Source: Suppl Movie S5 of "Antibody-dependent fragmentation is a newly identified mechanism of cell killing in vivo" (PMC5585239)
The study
The authors inject antibodies into living, anaesthetised mice and film the exposed liver by spinning-disk confocal intravital microscopy, to test what an antibody against the receptor CXCR3 (clone CXCR3-173) does to invariant natural killer T (iNKT) cells.

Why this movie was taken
It is a comparison condition for the CXCR3-173 movies, but which one is unsure. The supplement says isotype control antibody; the main text says Fcγ receptor block (anti-CD16/anti-CD32) before CXCR3-173. Mice are CXCR6-GFP: bright green cells are mostly iNKT cells (at least 60–80% of GFP+ liver cells), dull green cells are hepatocytes, blue is PECAM-1 (sinusoid vessels), and magenta is F4/80 (Kupffer cells, the resident macrophages inside the sinusoids). Single panel, no clock. Stated rate is 4 frames per min for 30 min from antibody injection, but the file has only 74 frames, so its real duration is unsure. Scale bar 25 µm.

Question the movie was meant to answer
How do the bright green cells move and look over time, including where they meet Kupffer cells, under this treatment?

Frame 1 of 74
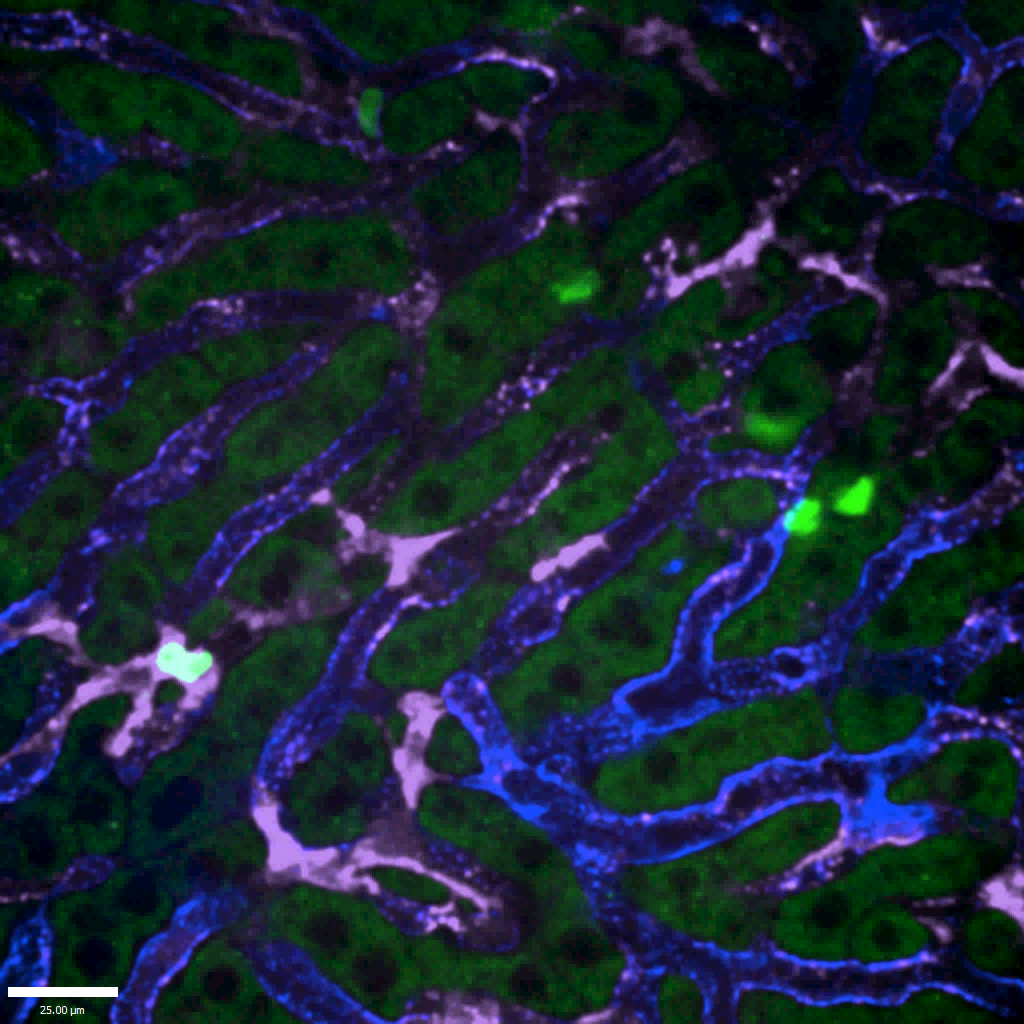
Liver sinusoids are narrow, slow-flowing capillaries running between plates of hepatocytes, and here PECAM-1 outlines their endothelium while the hepatocytes fill the spaces between as dim cells with dark nuclei. Kupffer cells, marked by F4/80, sit inside these vessels and send branched arms along and across the lumen, where they capture particles and antibody-coated material from the blood. From other work, iNKT cells patrol by crawling along the sinusoid wall without directional bias, and stop when T-cell receptor or cytokine signals activate them; LFA-1–ICAM-1 adhesion keeps them in the liver, while CXCR6 mainly supports their survival and is not needed for the crawling itself [PMC7527534].

The experiment asks whether this patrol continues in a comparison condition for CXCR3-173. If the antibody was an isotype control, it tests for nonspecific antibody effects; if Fcγ receptors were blocked first, it tests whether CXCR3-173 needs them, perhaps on Kupffer cells.

At the start, about six GFP-bright cells, probably mostly iNKT cells, are scattered through the network. They are compact, roughly 8–13 µm long, and some are wedge-shaped or elongated, which would fit crawling, though one frame cannot show movement. Two lie close together beside a strongly PECAM-1-positive sinusoid. Another overlaps a branched Kupffer cell, so they may be touching, but whether that is a lasting arrest or a passing encounter is still open.

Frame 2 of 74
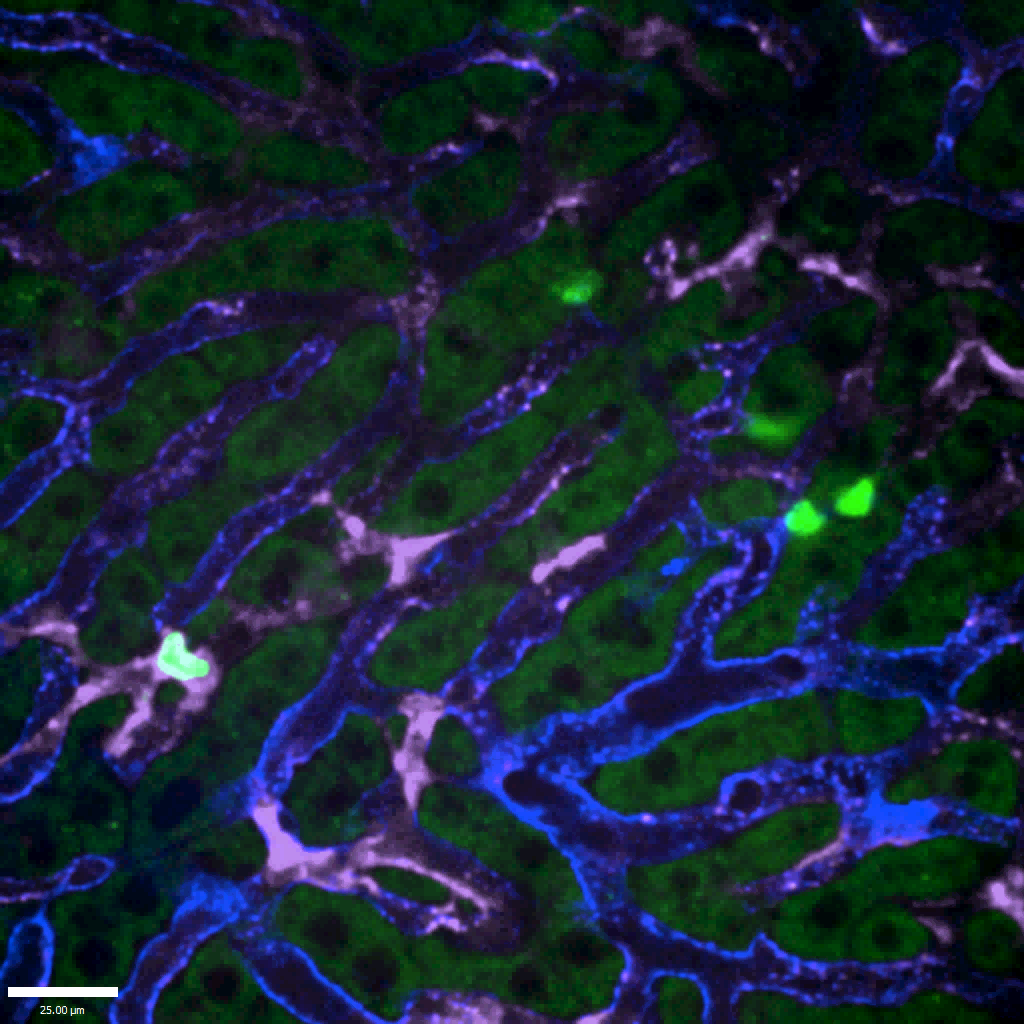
The GFP-bright cells are already behaving differently from one another: one has left the imaged plane while most hold their places. The elongated cell in the upper sinusoid is gone, with no clear match nearby. Because the hepatocytes, Kupffer cells and other GFP-bright cells stay in register, it was probably crawling or carried away by blood, though a small move in depth would also hide it.

The cell overlapping the Kupffer cell stays put but bends into an L, pushing a lobe about 2–3 µm up one side. That points to active reshaping of its actin cortex, so it is probably probing the macrophage or starting to turn. Continued overlap fits contact, but one interval cannot establish arrest. The close pair barely moves and becomes only slightly rounder.

The PECAM-1 outlines shift between vessel wall and open lumen, most likely because breathing moved that channel's plane, not because the endothelium remodelled.

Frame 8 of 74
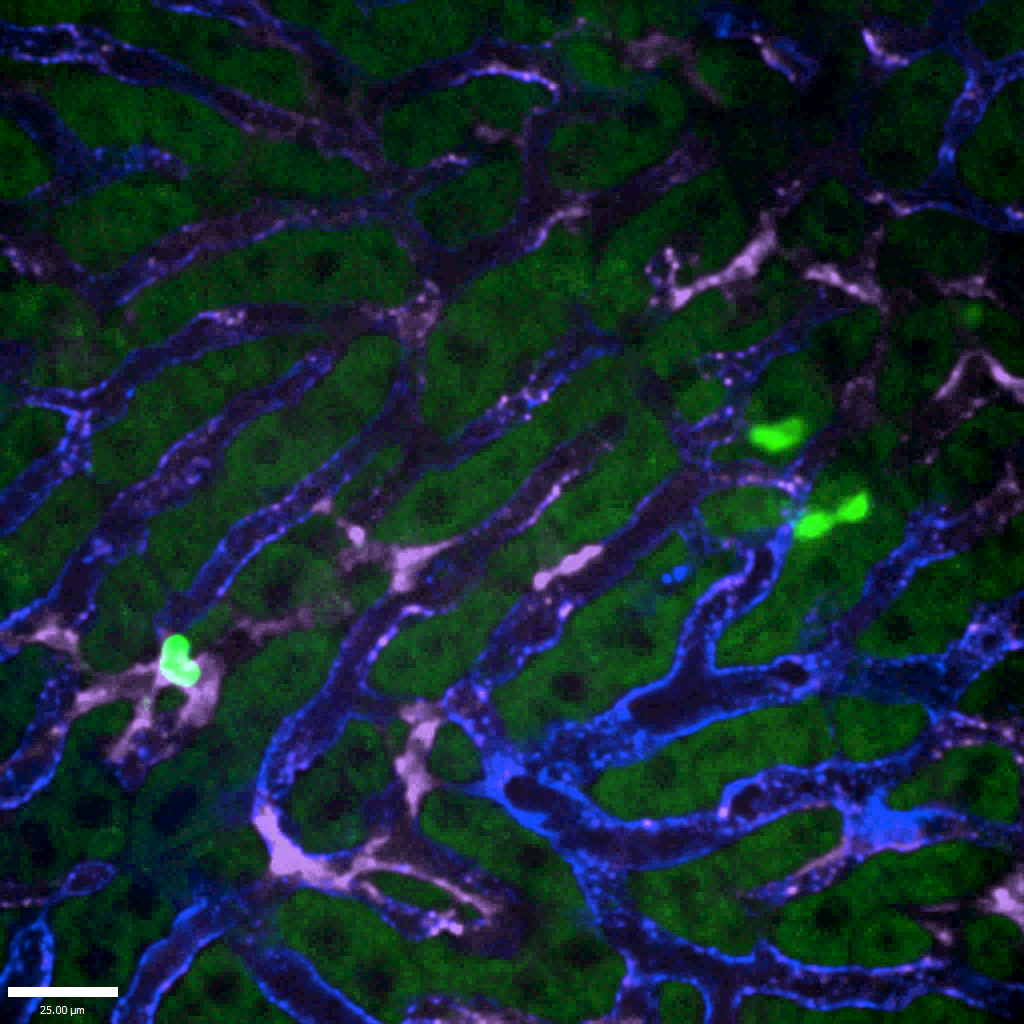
The GFP-bright cells are still actively changing shape, but those that stay in view make little headway, so this looks more like local probing than patrol. The close pair stretch toward each other until their bodies meet, then thin, leaving only a narrow waist between them. Their centres shift just 2–3 µm over perhaps 1.5–2.5 min, given the uncertain timing. They may be touching in a shared sinusoid, but overlap in depth could look the same.

The cell on the Kupffer cell draws in its side arm, extends a lobe partly off the F4/80 signal, then settles back with almost no net displacement. Continued overlap through these shape changes strengthens the case for sustained contact, though not for T-cell receptor-driven arrest.

One isolated cell fades out while the dim cell above the pair becomes bright and two-lobed. Both may be crawling through depth, but a slight focal drift could contribute. The Kupffer cells keep their positions and main arms.

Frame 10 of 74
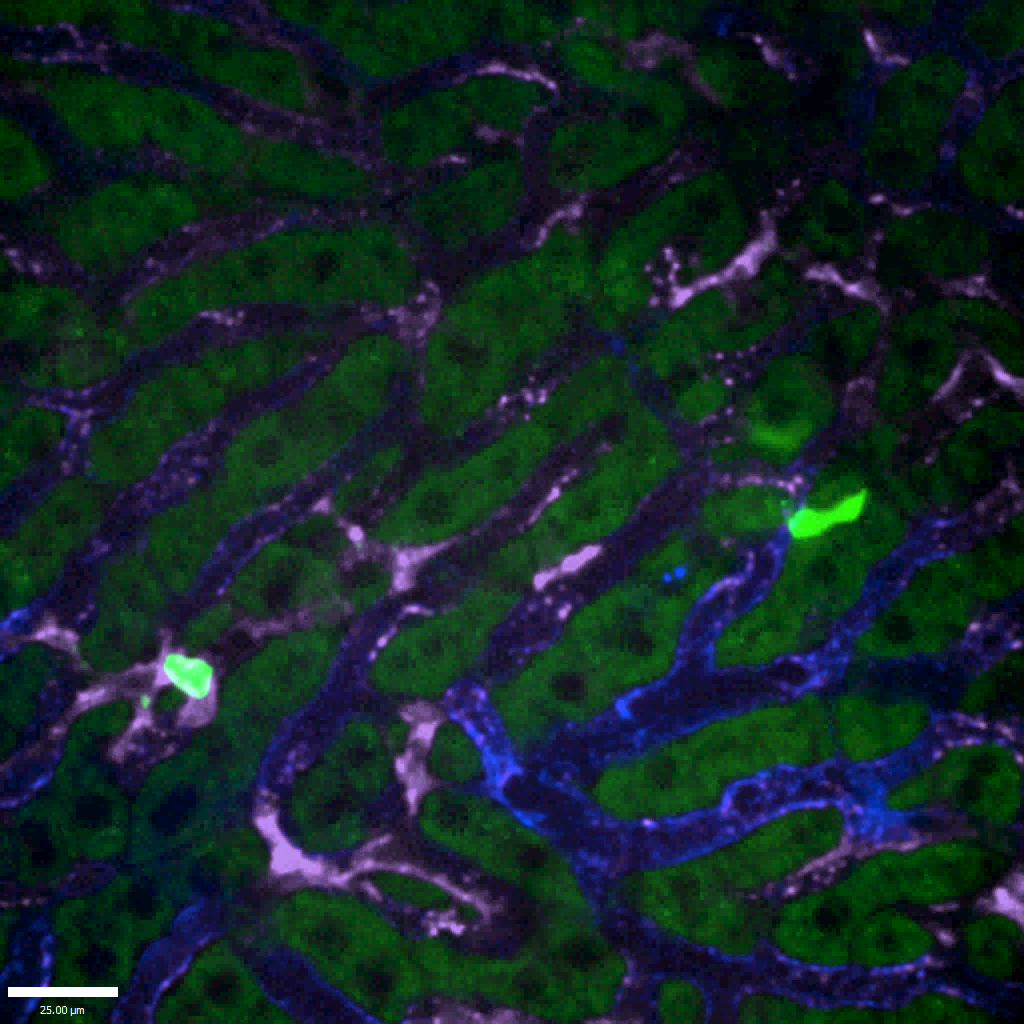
The GFP-bright cell on the Kupffer cell pulls in the lobe it had extended off the macrophage and gathers into a compact body lying almost wholly over F4/80 signal. Its centre moves about 4 µm toward the macrophage body over roughly 30–50 s, probably by cortical contraction while it stays attached. This favours continued, mobile contact over a rigid arrest. A small GFP spot on a nearby Kupffer cell arm, several micrometres from the cell's edge, becomes clearer; it could be the tip of a thin process, material taken up earlier or autofluorescence.

The waist of the close pair fills in, leaving one continuous outline about 19 µm long, while both ends move less than 1 µm. Its area, near 120 µm², still matches the two separate bodies seen at the start, so these are probably two cells pressing together or overlapping in depth rather than one stretched cell.

The cell above dims to a crescent without moving sideways, so it may be dipping through the plane. PECAM-1 dims broadly while vessel paths persist, which suggests a focus or signal change rather than endothelial loss.

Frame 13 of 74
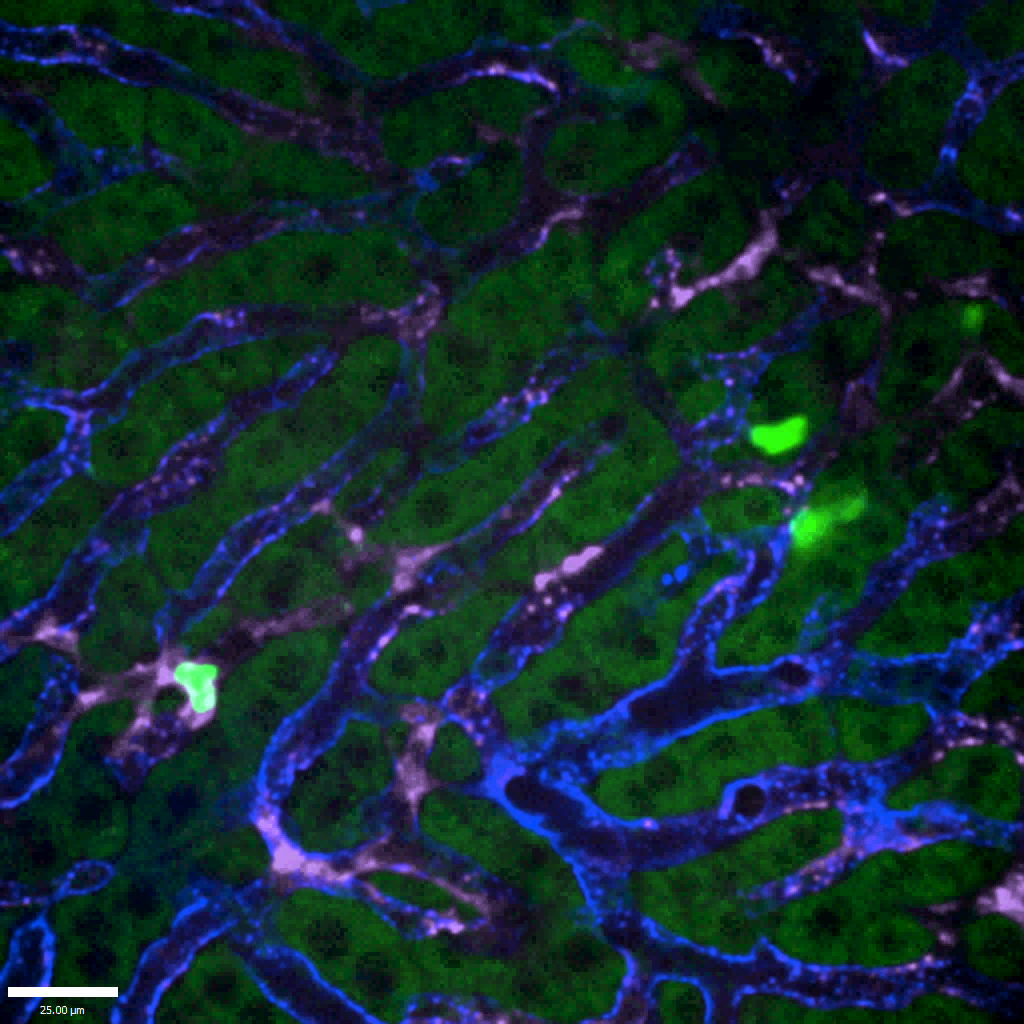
The GFP-bright cell on the Kupffer cell is remodelling again, this time along the macrophage. From a compact body it pushes out a lobe step by step, following the curved F4/80-positive arm, and its centre moves about 3 µm over perhaps 45–75 s. The advance stays almost wholly over F4/80 signal, which strengthens the case for mobile contact: the cell is probably crawling over the macrophage or along the wall beside it, through actin-driven protrusion. The small GFP spot near the arm becomes hard to see, leaving its identity open.

The cell above the pair brightens, dims slightly and brightens again in the same place, so it is staying put rather than leaving. The joined pair first advances its vessel-side end by about 2 µm, then fades into two unequal lobes, as expected for two cells in contact. The pair fades as the neighbour brightens, which fits a shift in the imaged depth better than independent migration. A faint GFP-positive cell or process also appears near another Kupffer cell arm.

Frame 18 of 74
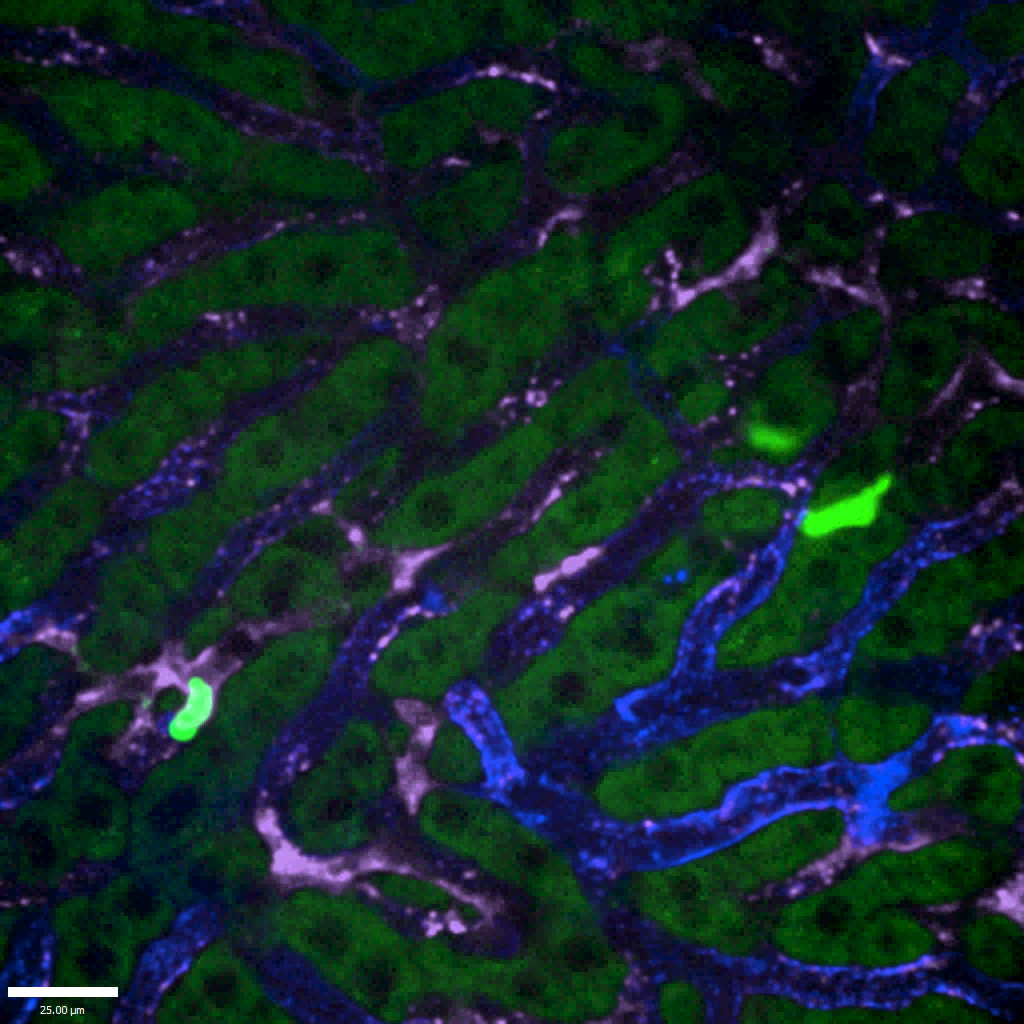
The GFP-bright cell on the Kupffer cell is crawling rather than only reshaping. It stretches into a curved body around the gap between F4/80-positive arms, its front advancing about 6 µm while its rear draws up about 3 µm. Its centre moves roughly 6 µm over about 75–120 s, continuing along the same arm. It still overlaps F4/80 signal, which favours slow, guided crawling with contact over fixed arrest, although the sinusoid wall could be the actual track.

The joined pair near the PECAM-1-rich sinusoid becomes evenly bright, and its outer end sends a narrow process about 7–8 µm away from that vessel; the vessel-side end then withdraws about 4 µm, mostly in a single interval. The outline covers about 150 µm², still two cells' worth, so the outer cell is probably reaching outward while its partner draws back against it.

The neighbour above dims abruptly as the pair brightens, again suggesting a depth shift. PECAM-1 dims and its lumens close late in the interval, but these swings do not follow the GFP changes, so they need not share that cause.

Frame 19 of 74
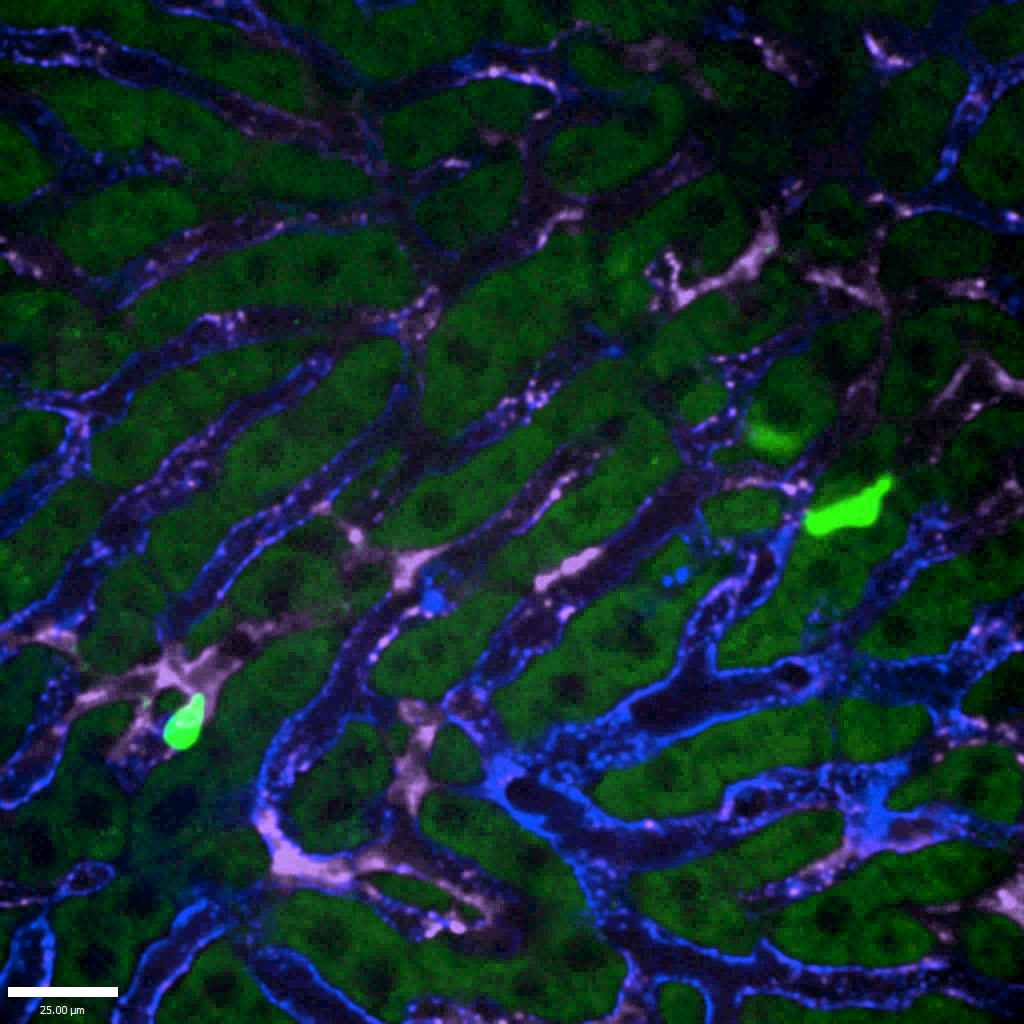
The GFP-bright cell on the Kupffer cell continues crawling in the same direction, now mainly by bringing up its rear. Its rounded leading end widens and advances about 2 µm, while the trailing end withdraws 3–4 µm and narrows, turning the curved body into a teardrop. Actomyosin contraction at the back is probably squeezing the cell contents forward. The narrow tail still overlaps F4/80 signal, but the broad front overlaps it less, so the cell may be moving off this arm, which would fit passing contact better than arrest.

The joined pair barely changes: its vessel-side end draws in by about 1 µm while the outer cell's process holds, so the vessel-side cell is probably still withdrawing slowly.

PECAM-1 sharpens into walls around open lumens, yet hepatocyte nuclei, Kupffer arms and the dim GFP-positive neighbour change little. Breathing probably moved the PECAM-1 exposure alone, so PECAM-1 swings by themselves do not show that the GFP-bright cells changed depth.

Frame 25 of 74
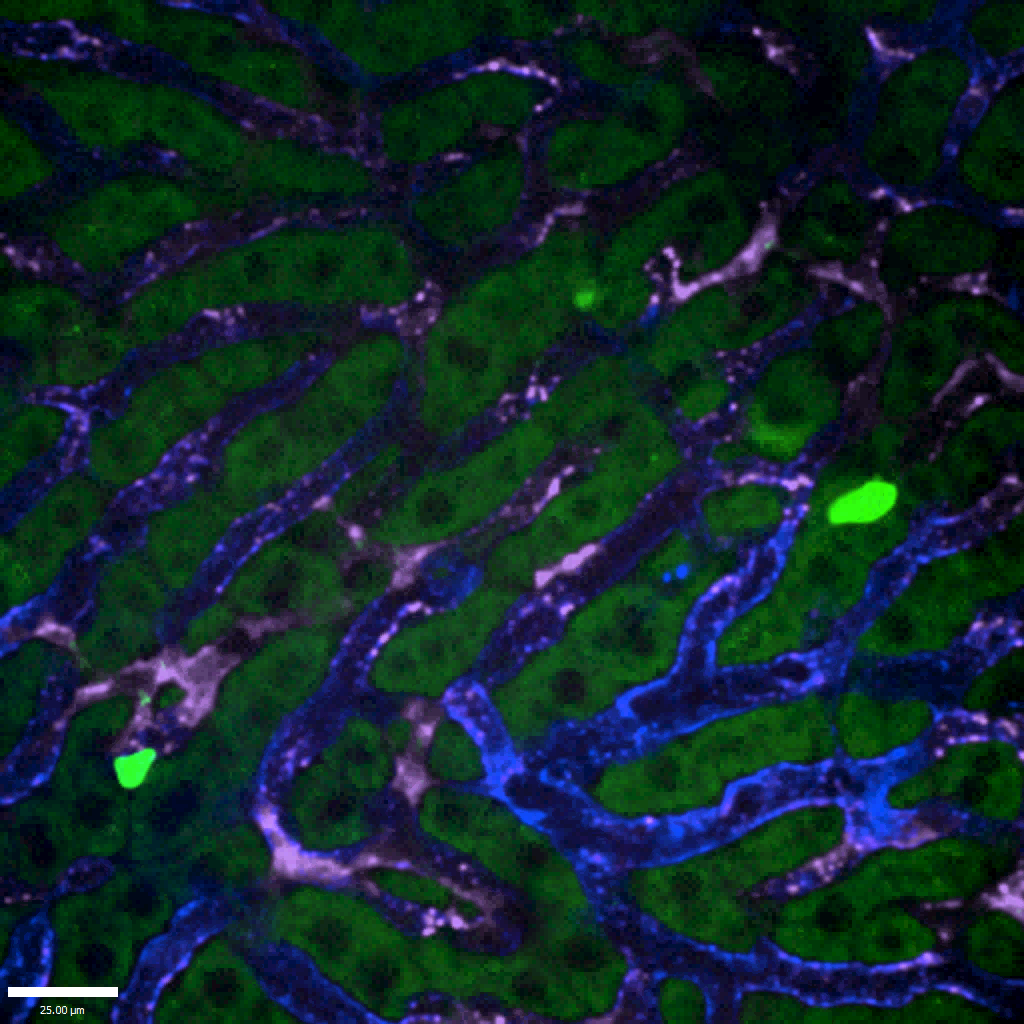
The GFP-bright cell on the Kupffer cell stops lingering and crawls off it, so this contact was passing rather than an arrest. It moves about 15 µm over roughly 1.5–2.5 min, curving around the gap between the F4/80-positive arms, then slows and shortens into a compact wedge at the edge of the lower arm. Steady travel with continual shape change fits actin-driven crawling better than washout by blood. At most its trailing edge still touches the macrophage, whose arms stay in place, and no bright piece of the cell is left behind. The small GFP spot on the Kupffer cell stays where it was, so it is not the tip of this cell's process; older engulfed material or autofluorescence is more likely.

The vessel-side end of the joined pair draws in by about 5 µm while the outer part widens, leaving one oval outline. Its area, about 120 µm², is still more than one cell's worth, so the two cells are probably stacked in depth.

A small GFP-bright profile appears late, within about 2 µm of where the isolated cell faded out early in the recording. It is probably that same stationary cell returning to the imaged plane.

